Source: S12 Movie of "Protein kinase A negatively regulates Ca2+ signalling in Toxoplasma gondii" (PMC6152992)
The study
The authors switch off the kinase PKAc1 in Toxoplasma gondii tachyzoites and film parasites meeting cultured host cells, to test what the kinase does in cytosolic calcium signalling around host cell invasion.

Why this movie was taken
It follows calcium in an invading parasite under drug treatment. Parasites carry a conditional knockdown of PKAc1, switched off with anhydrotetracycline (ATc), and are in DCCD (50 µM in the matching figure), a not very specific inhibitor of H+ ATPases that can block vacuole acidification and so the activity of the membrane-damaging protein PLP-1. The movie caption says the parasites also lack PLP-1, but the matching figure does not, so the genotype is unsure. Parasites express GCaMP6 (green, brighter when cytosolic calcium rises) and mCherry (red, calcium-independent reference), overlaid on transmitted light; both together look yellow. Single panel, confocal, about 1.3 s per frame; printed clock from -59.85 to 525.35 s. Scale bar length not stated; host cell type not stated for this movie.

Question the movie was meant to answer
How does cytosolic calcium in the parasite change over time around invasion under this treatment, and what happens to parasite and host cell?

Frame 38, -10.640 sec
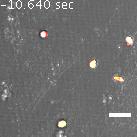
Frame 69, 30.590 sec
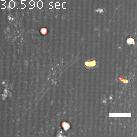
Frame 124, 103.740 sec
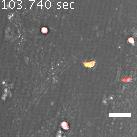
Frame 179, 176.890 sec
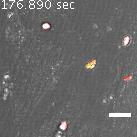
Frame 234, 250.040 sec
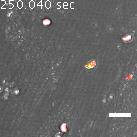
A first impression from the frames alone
Calcium stays high for over four minutes around probable entry, then falls without PKAc1. Frames: the GCaMP6 share stays strong from clock zero, eases by about a quarter between about 130 and 178 s, holds a plateau, then falls to near zero between about 265 and 310 s with a brief flicker near 283 s. Known: PKAc1 is proposed to switch calcium off after entry, and companion films with PKAc1 show loss within 15 to 25 s. Inference: a slower clearance route (store or plasma membrane pumps, fading release, residual kinase) can finish the job, or DCCD shortens a state that otherwise persists. The stepped course suggests more than one process.

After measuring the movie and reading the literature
Parasite calcium stays high, then drops late
In one Toxoplasma parasite treated to remove a calcium-lowering kinase, calcium stays high for nearly five minutes around entry into a host cell and then drops sharply, as the authors already plotted for this same parasite; the slow first step seen in the movie colours is not in their trace.

First, what could not be tested: kinase level in this cell, which process removes the calcium, and digitised fall times of the published traces. The claim is therefore about one parasite, set beside 15 published traces read by eye.

That parasite keeps its calcium reporter bright around entry and loses it late. The displayed green share is 0.73 just after clock zero, 0.82 at 30-80 s, 0.44 at 262-272 s and 0.05 by 302-312 s. Red signal hardly changes through most of the drop, and a neighbour becomes strongly green at 350-400 s, so focus and bleaching are poor explanations.

In 3 of 3 films with the kinase, displayed green is mostly gone within about 12-25 s, although the authors mark baseline only at 79.8 s in their parental example. A lasting late fall repeats in 0 of 2 other kinase-off films: S9 switches off at about 195-220 s but returns, and S11 stays high in the authors' trace.

The finer description fails. The reader saw easing at 130-178 s, then a plateau, and inferred more than one process. The pixels show a smooth slope during clipping, whereas the authors' trace of this cell rises from about 78% to 88%, then falls steeply with a short shoulder. 'Near zero' is a display floor; the plotted ratio settles near 30%. The S11 invader shows how far the overlay can mislead. Against my own reading, the displayed fall precedes the plotted one by roughly 20 s, unexplained.

The source paper already reports the result: Fig 6Ci marks baseline at 325.85 s, Fig 6Cii plots the cell, and 14 of 15 DCCD traces in S10 Fig fall, about 7 of them after 150 s. The text gives a mean near 150 s for knockdown alone against 20-40 s for controls.

Eventual calcium lowering by another route is a fair inference but untested. That DCCD shortens the high state is not supported against knockdown alone, which falls earlier on average, and about 9 of 26 drug-free knockdown traces also fall late, some after host-cell exit. In the PLP-1-deleted knockdown, 5 of 12 traces stay high, but strain and drug both differ.

A possible new reading is that the kinase sets the timing of the drop more than its speed. At least 2 of 15 traces decline gradually instead, so I rate it low. The finding is real in its main point and already published.

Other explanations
1. Focus, bleaching or display effect for the late fall: unlikely (0.07); red changes little across most of it and another cell lights up green later.
2. Display effect for the early easing and 'plateau': likely (0.8). Clipping, and the authors' ratio rises. The overlay also misreports S11: green share 0.02-0.15 where the authors plot 70-90%, assuming I tracked the marked cell. I did not model the display.
3. DCCD shortens a lasting high state: against knockdown alone, no; mean time to 35% is later with DCCD (about 250 s, read from Fig 6D, against about 150 s). Against the PLP-1-deleted knockdown it stays open: 5 of 12 traces stay high throughout, but strain and drug both differ.
4. Late fall needs DCCD: no. About 9 of 26 knockdown traces without drug first reach 35% after 150 s (by eye). Several of these follow host-cell exit, so they are imperfect matches.
5. Residual kinase: cannot be excluded (0.35); PKAc1 not stained per cell.
6. Late entry delays the fall: not supported; authors mark entry complete at 70.49 s, over 200 s earlier. I could not verify entry independently at 137 x 137 pixels; falling transmitted-light contrast from 0 to about 125 s agrees.
7. Two processes from a stepped course: the early step is absent from the authors' trace; only a small late shoulder remains.

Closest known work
PMC6152992 (source, opened): same cell, same measurement, same late fall; it does not discuss the eventual fall as a process in the passages read. PMC11321763 (SPARK, eLife 2024, passages opened): cites Jia 2017 and Uboldi 2018 for PKA C1 preventing premature exit; no post-entry calcium time course in those passages. Jia et al 2017: not opened, not found by search; known only from these citations. PMC12056192 (SERCA in T. gondii), PMC12611264 (ER calcium transfer) and PMC4850295 (GCaMP screen): search abstracts only. Nothing is left as new in the observation itself.

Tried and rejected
Overlay ratio measured in a fixed box and a segmented mask: both give the late fall and a gradual early slope; the step was rejected against the authors' trace. Focus and bleaching tested with red signal and neighbours. Overlay checked on five other movies: sensible timing in S7-S10, fails in S11. The lower-right former partner also loses green, from 0.39 at 20-30 s to about 0 by 80-130 s; its entry state is unknown, so it is not counted. Not run: digitised fall times, a display simulation, per-cell PKAc1.

